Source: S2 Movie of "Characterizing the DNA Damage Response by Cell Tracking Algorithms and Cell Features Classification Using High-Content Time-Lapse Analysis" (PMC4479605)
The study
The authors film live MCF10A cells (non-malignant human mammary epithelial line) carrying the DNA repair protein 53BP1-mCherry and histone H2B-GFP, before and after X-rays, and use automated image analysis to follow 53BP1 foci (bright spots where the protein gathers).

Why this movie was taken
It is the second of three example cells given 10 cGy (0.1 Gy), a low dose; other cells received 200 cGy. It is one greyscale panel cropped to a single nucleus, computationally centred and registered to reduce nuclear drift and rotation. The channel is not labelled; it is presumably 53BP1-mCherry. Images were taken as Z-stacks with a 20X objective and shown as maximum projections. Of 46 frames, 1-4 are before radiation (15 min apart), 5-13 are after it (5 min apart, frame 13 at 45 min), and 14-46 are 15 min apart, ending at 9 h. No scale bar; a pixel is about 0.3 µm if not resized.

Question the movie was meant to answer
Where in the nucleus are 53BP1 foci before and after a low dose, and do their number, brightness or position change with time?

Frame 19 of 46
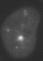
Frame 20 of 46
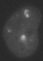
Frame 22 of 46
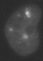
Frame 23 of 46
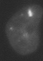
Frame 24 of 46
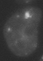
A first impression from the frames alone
One dominant focus at a time: 53BP1 dominance passes from central to edge to flank. Frames: the central focus fades as the edge focus grows (19-23), and the edge focus empties as the flank focus grows (30-33). Several sites are present, but one usually holds most of the focal signal. Inference: sites may compete for a limited 53BP1 or upstream factor pool, or exchange material like ripening condensates; in other work 53BP1 foci show condensate-like behaviour. Local lesion timing alone could give the same sequence by chance, and nuclear rolling could favour one site over another.

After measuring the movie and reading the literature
Repair foci take turns in one cell
In one lightly irradiated human cell, three fixed places in the nucleus became brightest with a repair protein one after another, but whether one place draws the protein away from another was not tested.

The cause of this sequence cannot be tested with these files: there are no sum projections, no histone channel, no unirradiated movie and no perturbation. What can be seen is the following.

After 0.1 Gy, three places in this MCF10A nucleus become brightest in turn. Central signal falls from 3089 to 382 as edge rises from 160 to 3372 (frames 19-23). Edge falls from 1704 to 60 as flank rises from 326 to 1668 (frames 30-33). One site holds at least 70% of the three-site signal in 13 of 17 frames. This is one cell and two handovers.

It is not a general rule. The same cell carried two to three large clusters during the first hour and almost none at 105 min. Of five other movies, only S3 ends with a single dominant focus. The edge site relights where an early focus stood, and the flank site glimmers for hours before growing.

Does one site take from another? In S2 the sums do not match: edge loses about 4000 and flank gains about 1200, edge collapses one frame before flank responds, and nucleoplasm is not depleted. In both handovers the larger focus shrinks, the reverse of ripening. I infer local timing at re-used sites as the likeliest main driver (50%).

Several measurements go the other way. Summed site signal is steadier than its shift null in 3 of 3 cells, weakly in S2 and S1 and most in S3. Changes at sites of one nucleus are more opposed than in mixed pairs, p 0.004, though with nine hand-chosen traces. In S5, one big focus loses about 4500 as other foci gain about 5400, with a nearly constant total for two hours. These fit a shared pool or upstream factor, which I now put at 30%. Rolling stays open at 12%, because nuclear shape changes at frames 30-31, the second handover.

The source paper describes re-used domains and population mass balance. Its Fig 8F shows this cell as a time projection, which hides the order. PMC7555951 already proposes that resolved foci return 53BP1 to a pool that feeds remaining foci. What is left is a single-cell sequence of a known kind. Sum projections of many nuclei, or removing one focus, would decide whether sites are coupled.

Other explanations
1. Shared limiting pool of 53BP1 or an upstream factor as main cause: 30%. For: steady totals in S3 and S5, lower-than-null sums in 3 of 3 cells, within-cell anticorrelation. Against: S2 imbalance, undepleted nucleoplasm, coexisting foci. A limiting factor other than 53BP1 cannot be seen here.
2. Rolling, focus or registration: 12%. For: nuclear aspect changes from 1.58 to 1.37 at frames 30-31, the second handover; the paper says cells deform and roll. Against: projections should keep foci that move in depth, and aspect and sharpness are steady at the first handover. Not settled without the histone channel.
3. Ripening: 4%. Against: in 2 of 2 S2 handovers the larger focus shrinks and the smaller grows; in S3 the final winner was the smallest at frame 13 (1792 against 2797 and 2945). For: in S3 from about frame 23 the larger focus grows as the smaller fades.
4. One focus moving between sites: 1%. Sites are visible together.
Other or unknown: 3%.

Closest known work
Nearest: PMC7555951 (opened, passages read). Live U2OS 53BP1-GFP after X-rays: foci resolve, remaining foci gain 53BP1, and its model says repair returns 53BP1 to the pool for remaining foci. Same: loss at some foci with gain at others. Differs: averages over many foci, not named sites in one nucleus in sequence. Left as new: one single-cell sequence.
PMC12461648 (opened, passages): 53BP1 in foci recovers with half-times of about 10-29 s, so exchange with free protein is fast.
PMC9602295 (opened, passages): review; fusion and fission of 53BP1 foci, droplet model unsettled.
PMC4479605 (source, opened): repair domains.
PMC10620078 (abstract only): damaged domains cluster by a polymer-type process.
Ochs 2016 and Mladenov 2019 are seen only as citations in PMC7555951.

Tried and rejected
Exact transfer in S2: rejected by the sums. Step-by-step edge-flank anticorrelation against shifts in S2: p 0.13-0.21, not convincing. Ripening: wrong direction in 2 of 2 S2 handovers. S3 is mixed: A loses about 1900 while C gains about 1600 (frames 14-17, near balance); B loses about 3500 while C gains about 600 (frames 24-30, no balance). S1 dominance depends on the detector: no site reaches 70% in 33 frames with fixed windows, but the automatic detector gives 0.7-1.0 in 5 of 10 sampled frames from 16 to 43, where it misses dim foci. Duplicate frames: none in S2. S5 frame 10 is mis-registered and excluded. S4 changes abruptly between pre-dose frames 1 and 4 and was used only for focus counts.

